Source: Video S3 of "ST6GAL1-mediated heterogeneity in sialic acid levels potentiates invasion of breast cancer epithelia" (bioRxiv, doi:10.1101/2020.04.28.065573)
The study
The authors sort the human triple-negative breast cancer line MDA-MB-231 into subpopulations by the level of α2,6-linked sialic acid on the cell surface ("medium" and "high"), and test how this sugar and the enzyme gene ST6GAL1 relate to behaviour in extracellular matrix.

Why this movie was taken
It is the scrambled-shRNA control (shSc) in "high" cells, to be compared with ST6GAL1 knockdown in the same cells. A multicellular cluster, coated with laminin-rich basement membrane matrix, is embedded in fibrillar Type 1 collagen. Brightfield, single panel, no fluorescent marker; total magnification 200X, no scale bar. Images were taken every 10 min for 24 h (144 frames); no clock is printed. The slightly darker square at top left is not explained. The identification rests on the file's "Video S3" label; nothing in the frames names the cells.

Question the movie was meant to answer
Over a day in collagen, does the cluster change in size, do any single cells move into the surrounding matrix, and if so how many and how fast?

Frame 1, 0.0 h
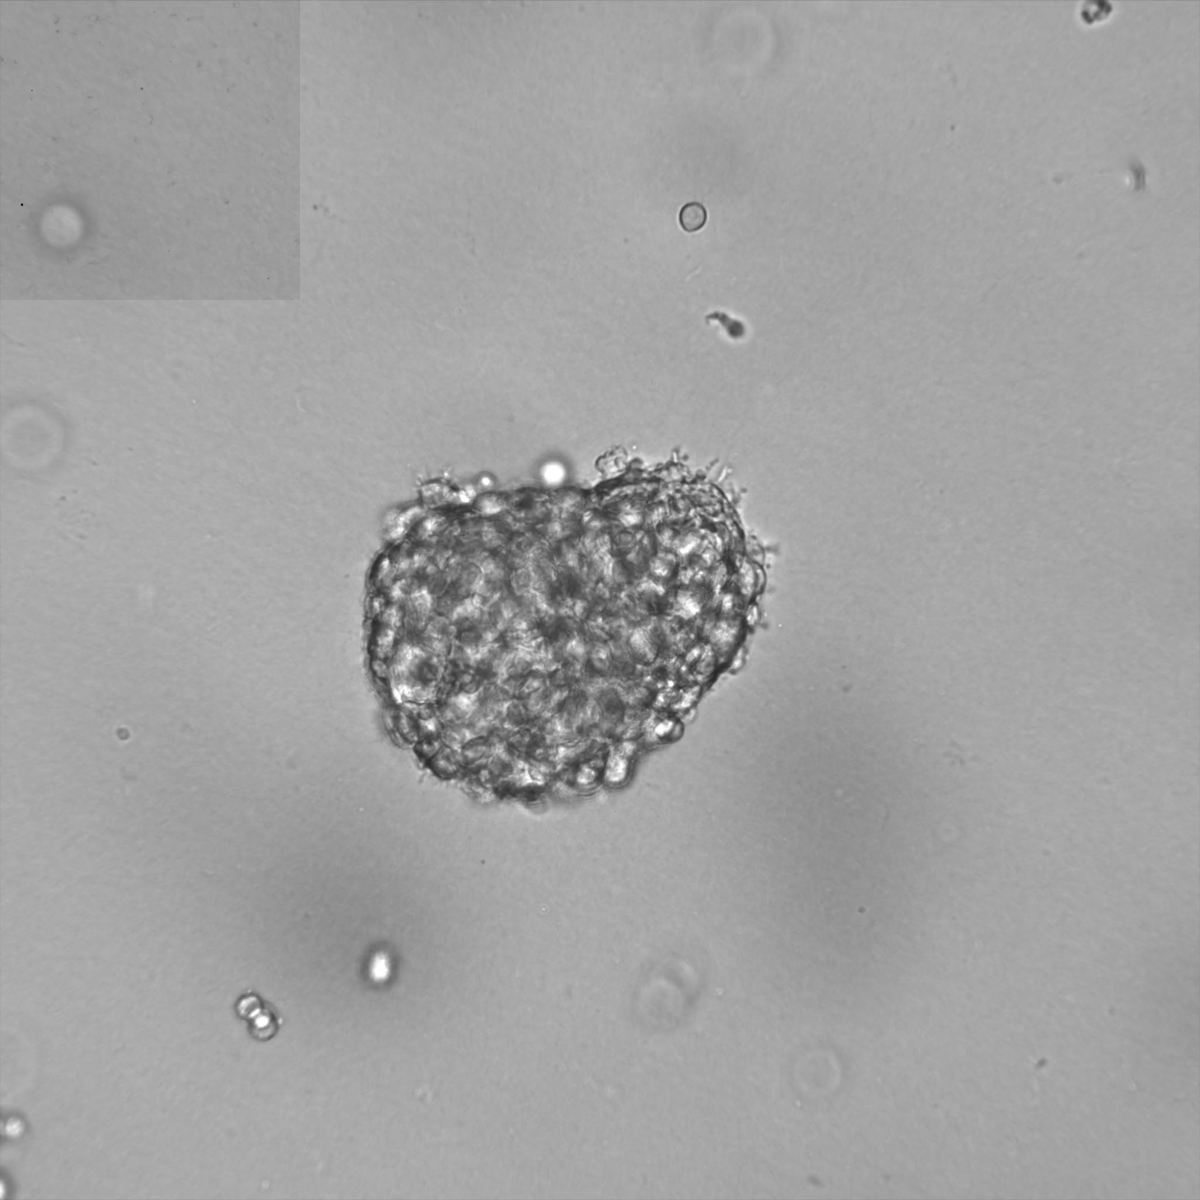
The system is a tumour-like cluster of MDA-MB-231 breast cancer cells, selected for abundant α2,6-linked sialic acid, facing two matrices in turn: a thin laminin-rich coat, then fibrillar collagen I. In other work, such cells are mesenchymal, with little E-cadherin, and invade by extending actin-rich protrusions, gripping fibres through integrins, pulling with actomyosin and, where pores are tight, cutting matrix with proteases. ST6GAL1 adds α2,6 sialic acid to N-glycans, including those on β1 integrins, so it could alter grip on either matrix. The scrambled shRNA should leave the enzyme intact, making this the baseline for the knockdown.

For now the cells are still together: they form a compact, slightly lobed mass roughly fifteen cell diameters across, mostly of rounded, tightly packed cells with a well-defined border. Fine spikes and small blebs fringe the upper and right margins, so some edge cells are probably already probing the coat or nearby collagen, although remnants of coat or dying cells could look similar. No elongated cell has clearly left. The few rounded cells or fragments scattered in the gel were there at the start, so they cannot be counted as invaders. Neither the coat nor the collagen fibres are resolved.

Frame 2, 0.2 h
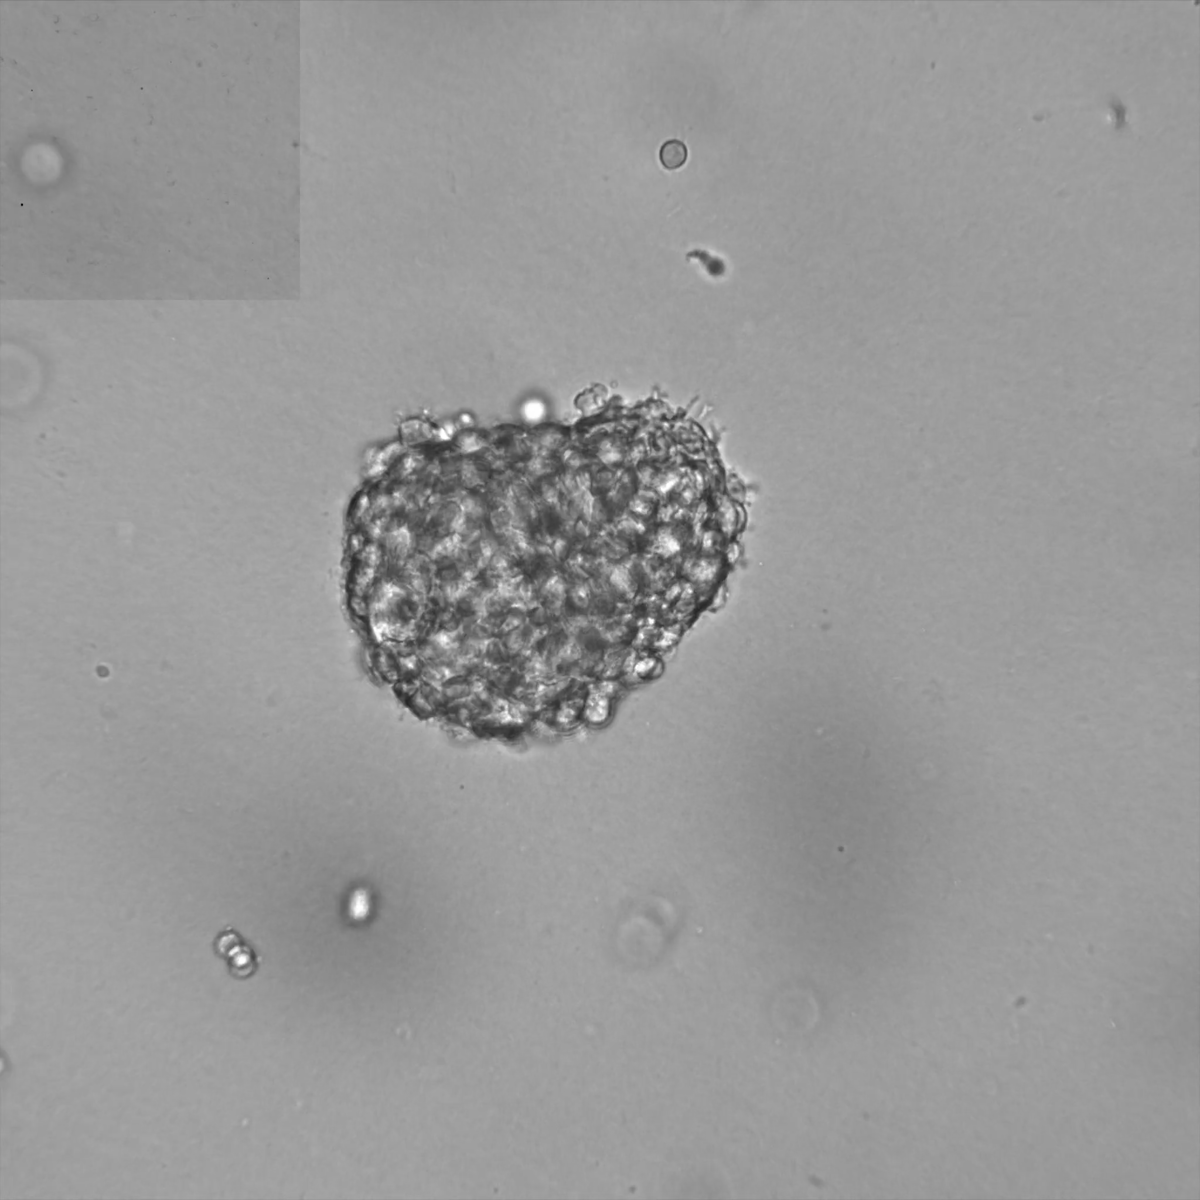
The cluster has not yet begun to invade or change size: over these ten minutes its outline, its lobes and the packing of its edge cells stay essentially the same. The cluster does sit in a new place, but the loose cells and debris, including those at other depths, moved by the same amount in the same direction. The gel or stage therefore shifted as a whole, and none of this displacement is migration.

The fringe of spikes and blebs on the upper and right margins persists, with only slight reshaping of the blebs. That fits edge cells probing without net advance, though passive coat remnants would also persist. A delay is plausible, since cells probably have to spread, assemble integrin adhesions and get through the laminin-rich coat before they can pull on collagen. From here, any cell's speed has to be measured relative to the cluster and the gel-bound debris.

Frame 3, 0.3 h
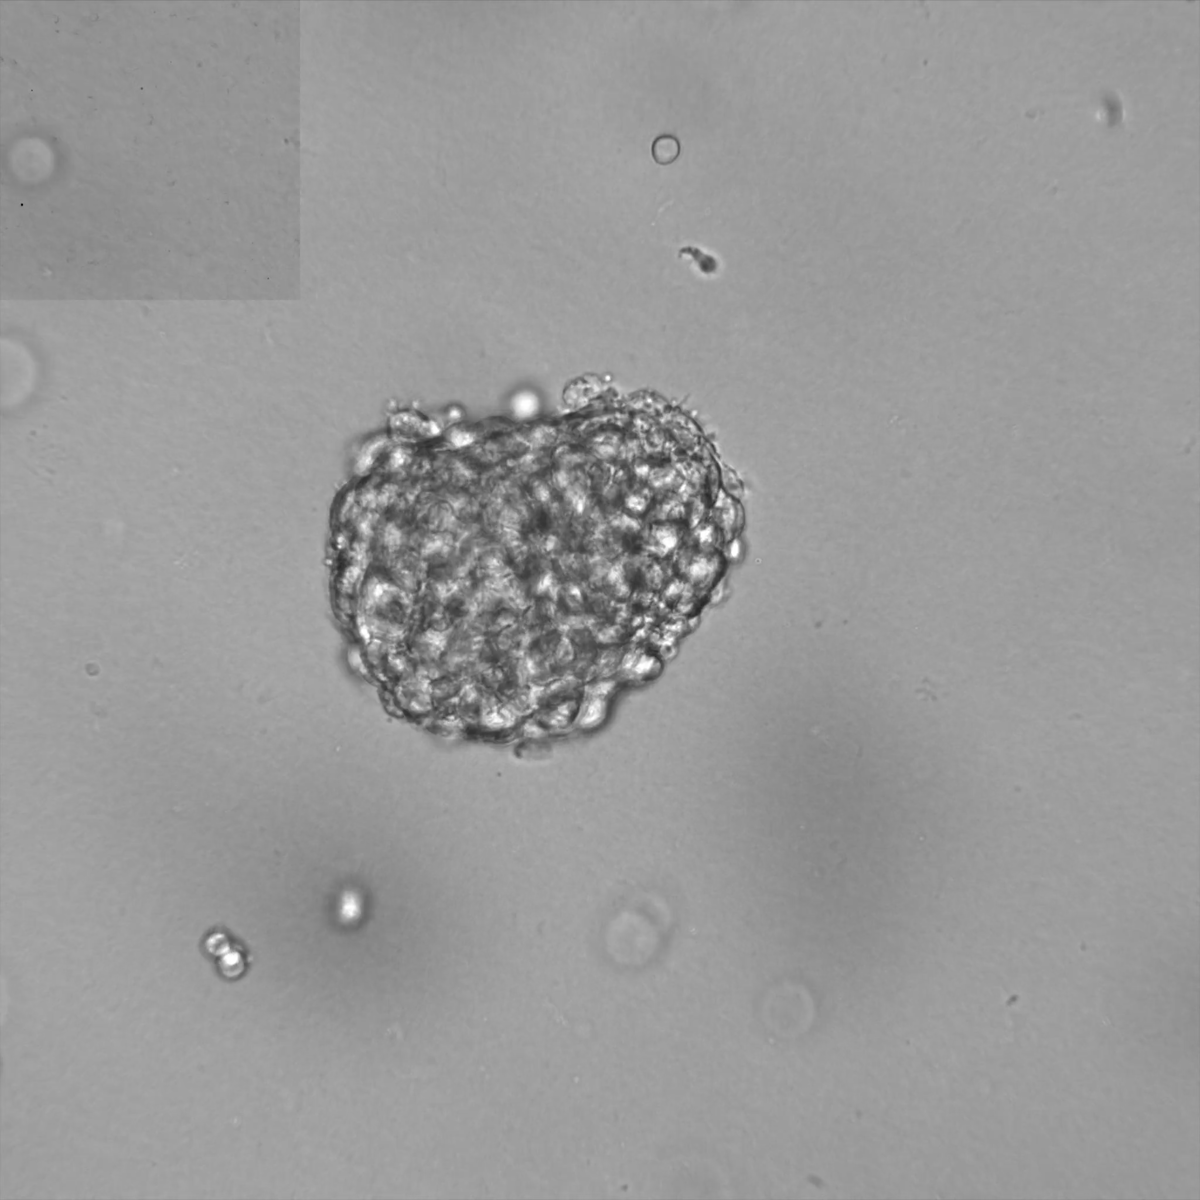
The cluster still holds together and no cell has left it, but its edge cells may be starting to rearrange. Measured against the loose debris, which again drifted as a group, the cluster looks a few percent wider, with its left and right borders both slightly farther out. Ten minutes is far too short for division to do this; edge cells spreading or bulging against the coat could. Focus also changed, since isolated cells in the gel altered their contrast, so part or all of the widening may be a different optical section through a rounded mass.

Several rounded cells along the lower right border now blend into a smoother contour, as they would if they were flattening against their neighbours. The blebby cell on the upper margin stands out more, and a pale body shows just beneath the lower edge, possibly a bulging cell or one newly in focus. The upper right spikes look sparser, which fits retraction or defocus. None of this is yet invasion.

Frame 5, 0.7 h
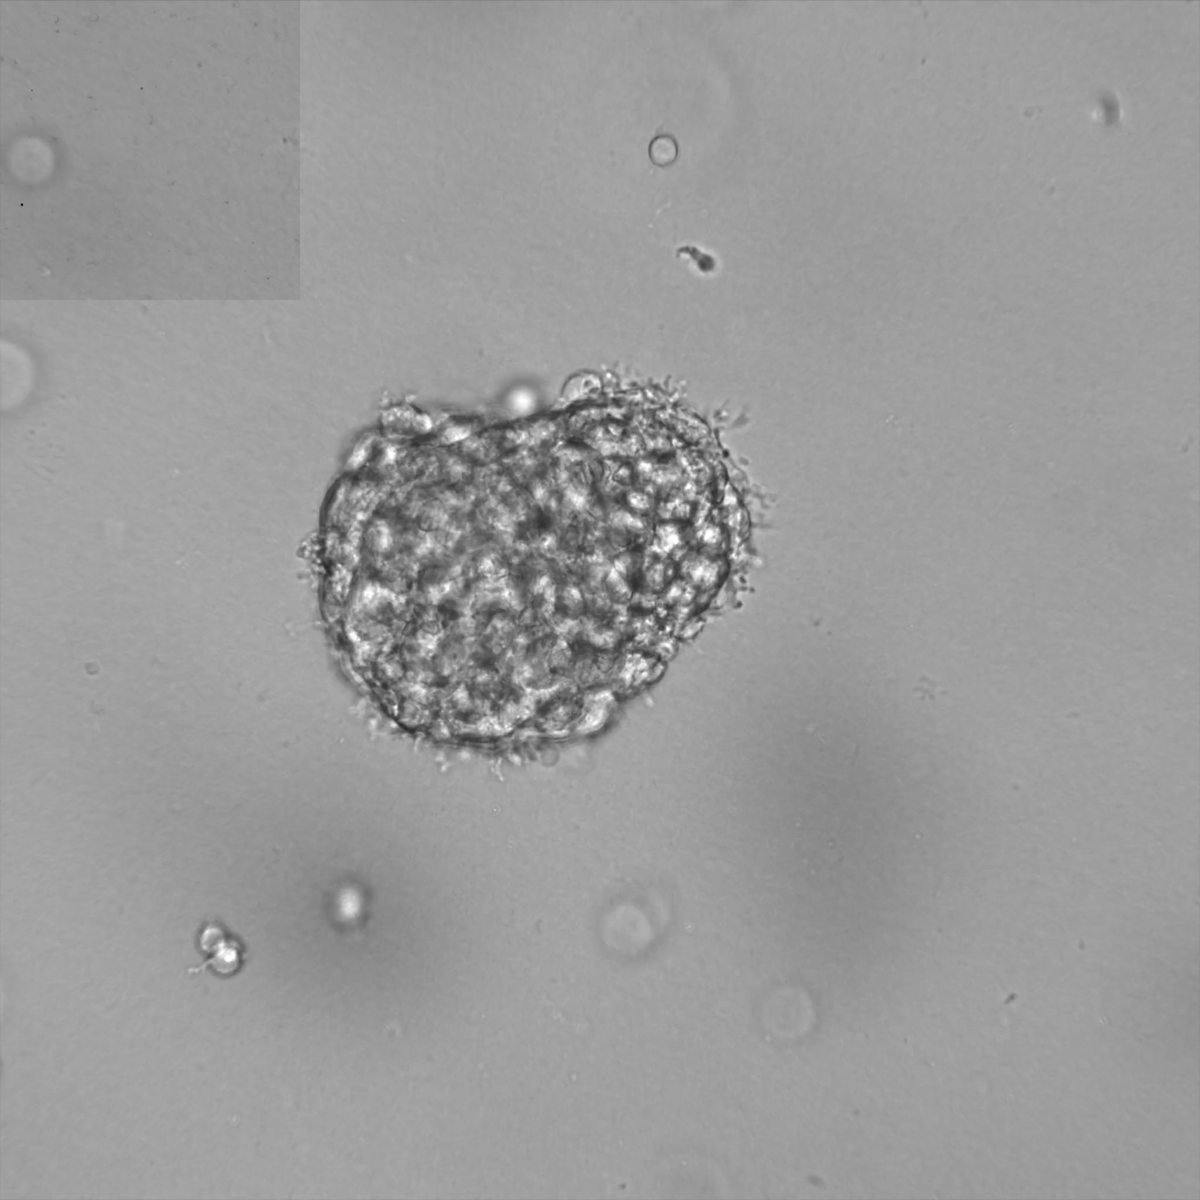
The edge cells have switched on protrusion around much of the cluster, the likely first step toward gripping the matrix. Spikes lengthened first on the upper right and right margins, with faint ones below; twenty minutes on, fine, partly branched or beaded processes, up to about a cell diameter long, also fringe the lower edge and a spot on the left. The lower right border stays nearly bare. Passive coat remnants, which I allowed for earlier, now explain the fringe poorly, because it has grown outward at several places.

Actin polymerization probably drives these processes, with integrins testing the laminin coat and perhaps collagen. One cell of the isolated pair in the gel also put out a thin process, so cells can protrude without cluster contact.

The cluster body widened by a few percent more and its contour smoothed, consistent with edge cells spreading and flattening, though focus may contribute. No cell body has left, so this is probing, not yet migration.

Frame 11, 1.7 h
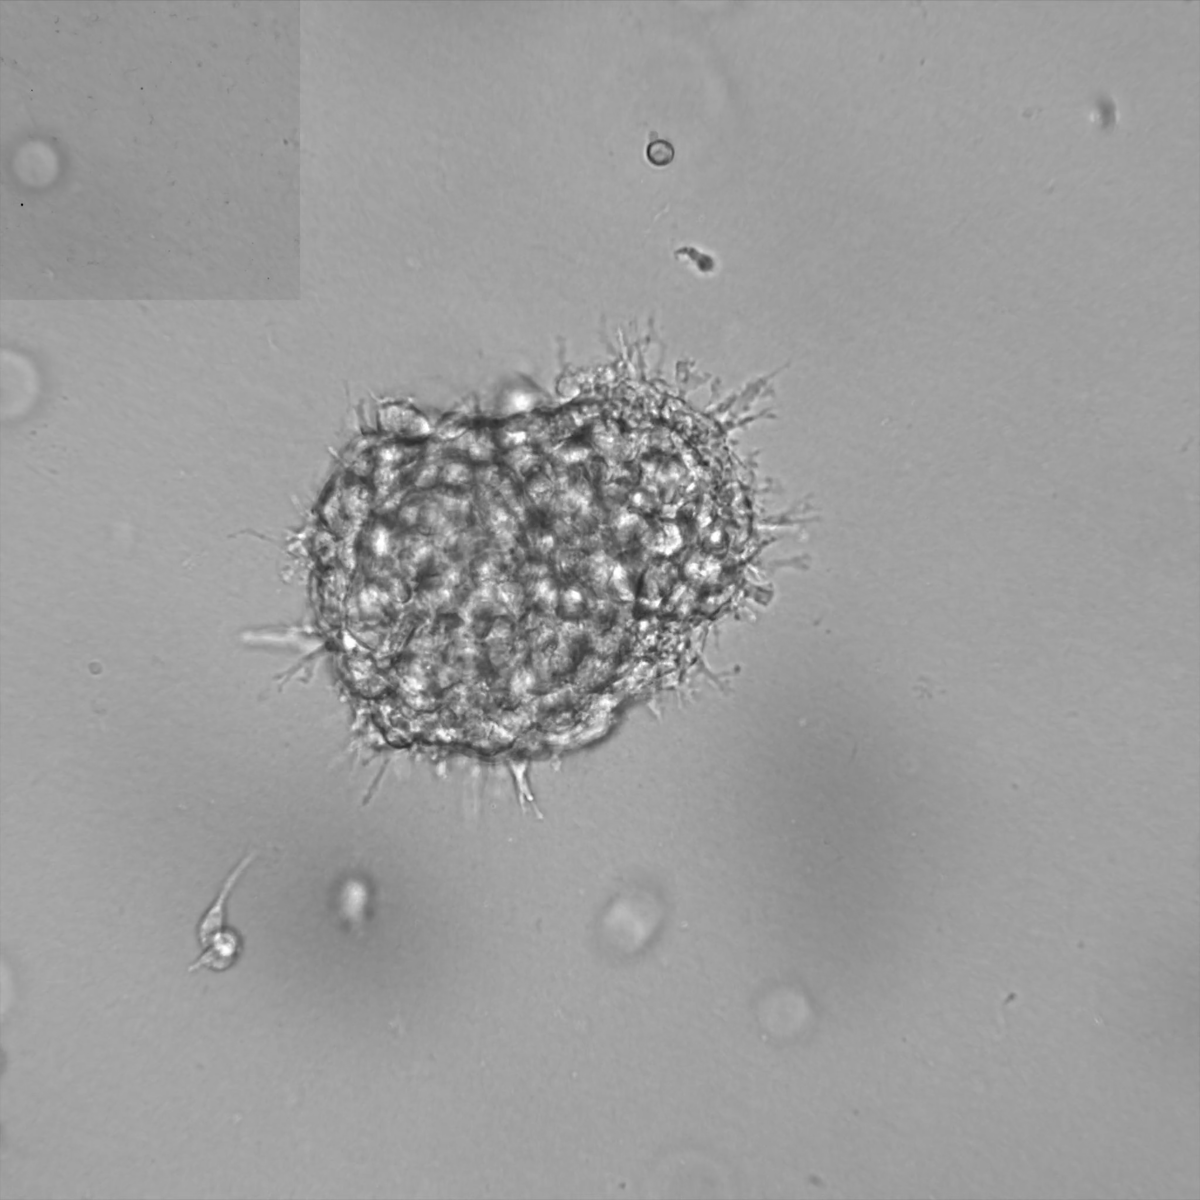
The edge cells have moved from fine probing to longer, sturdier protrusions that probably reach through the laminin-rich coat into collagen, and the gel is beginning to be drawn in. The right and upper right margins led. A forked process then shot out of the lower edge within about ten minutes and has since held its position with little further growth, as expected if its tips gripped fibres. A thick process followed on the left and now extends about two cell diameters. Actin probably drives the extension, with integrin adhesions stabilizing it. Neither these nor single fibres can be seen, but particles on all sides have started to creep toward the cluster, mostly by less than a tenth of a cell diameter and a few by up to a third. That fits early traction, although a settling gel could contribute.

The upper part of the lower right border has now joined in, while its lower part stays nearly bare. One cell of the isolated pair elongated into a spindle with a long, thin process, its body still beside its partner. Single cells can therefore polarize in this gel, but this one did not come from the cluster.

The cluster widened by only a few percent more, and no cell body has left it: the protrusions are advancing, the cells are not yet.

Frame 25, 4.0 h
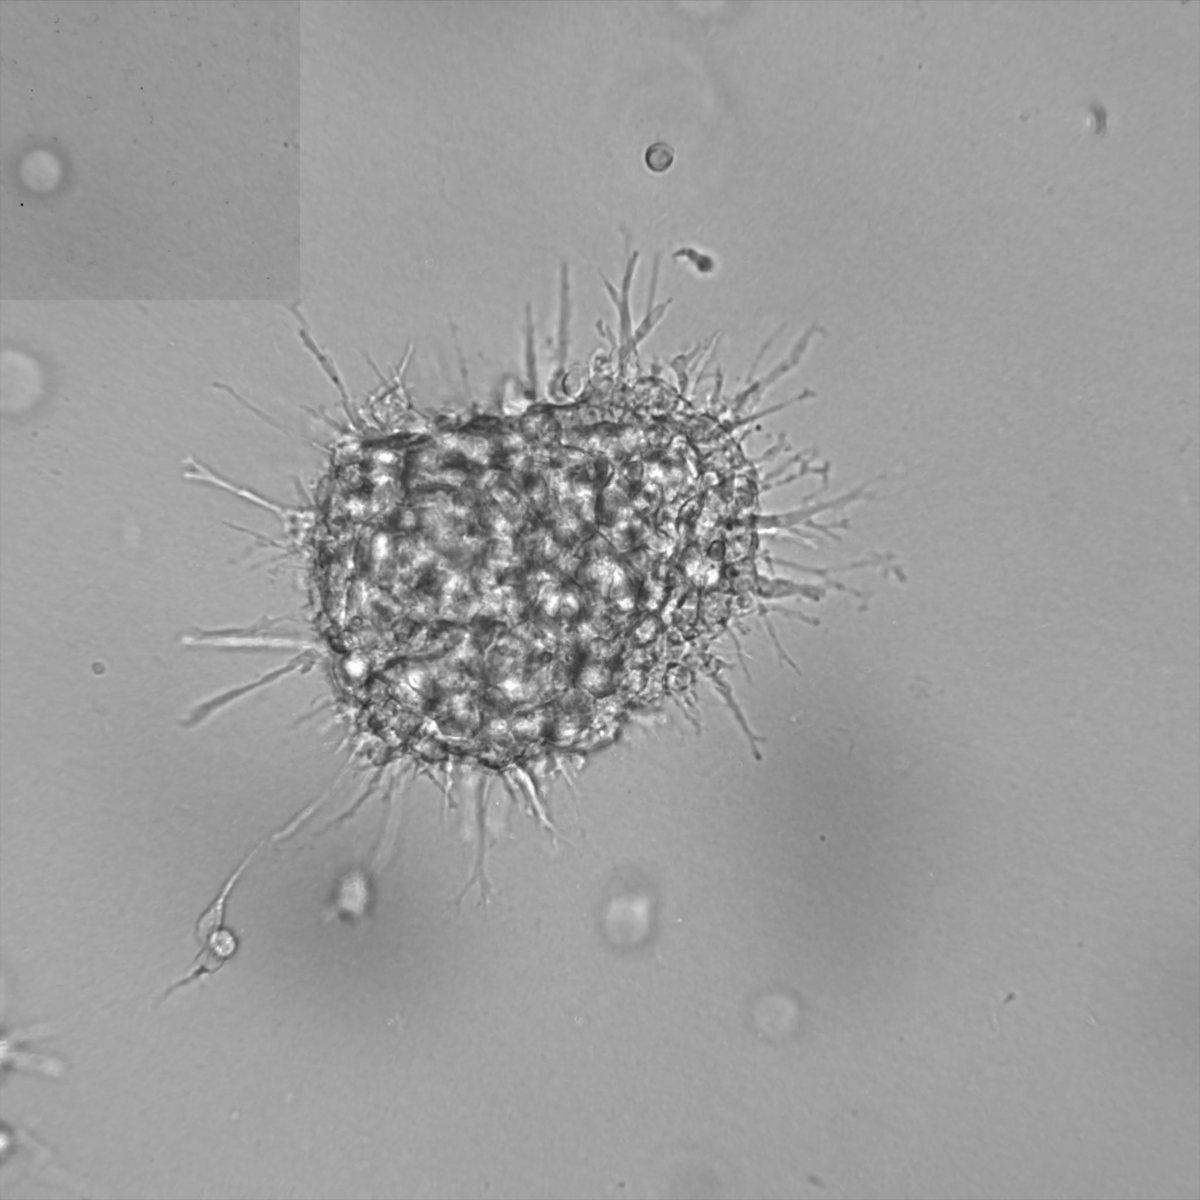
Edge cells all around the cluster now send long processes into the gel and are pulling on it, yet the cell bodies stay behind. New processes keep joining older ones, including several on the upper left and a late one from the lower right border; many reach four or five cell diameters, well beyond what a thin coat would be expected to span. Several end in forks, as if their tips were sampling different fibres. The thick left process lengthened mostly before 3.2 h and then nearly held, probably as actin-driven extension met adhesion and tension.

Particles in the gel have moved toward the cluster from every side, typically by about a sixth of a cell diameter and in places by a third to two thirds. The shift is slightly larger near the cluster than far from it, the opposite of what uniform gel shrinkage would give, so traction by the cells is the likeliest cause. In other work, single MDA-MB-231 cells contract the collagen around them [PMC3316584].

The compact body is only slightly wider, and no cell has left.

Beside the isolated pair a third body now shows under the round cell. The upper cell's process nearly meets, or overlaps, one from the cluster, while a separate process from the lower body points away, so the group has no shared direction. Processes entering at the lower left edge of the field belong to other cells, not escapees.

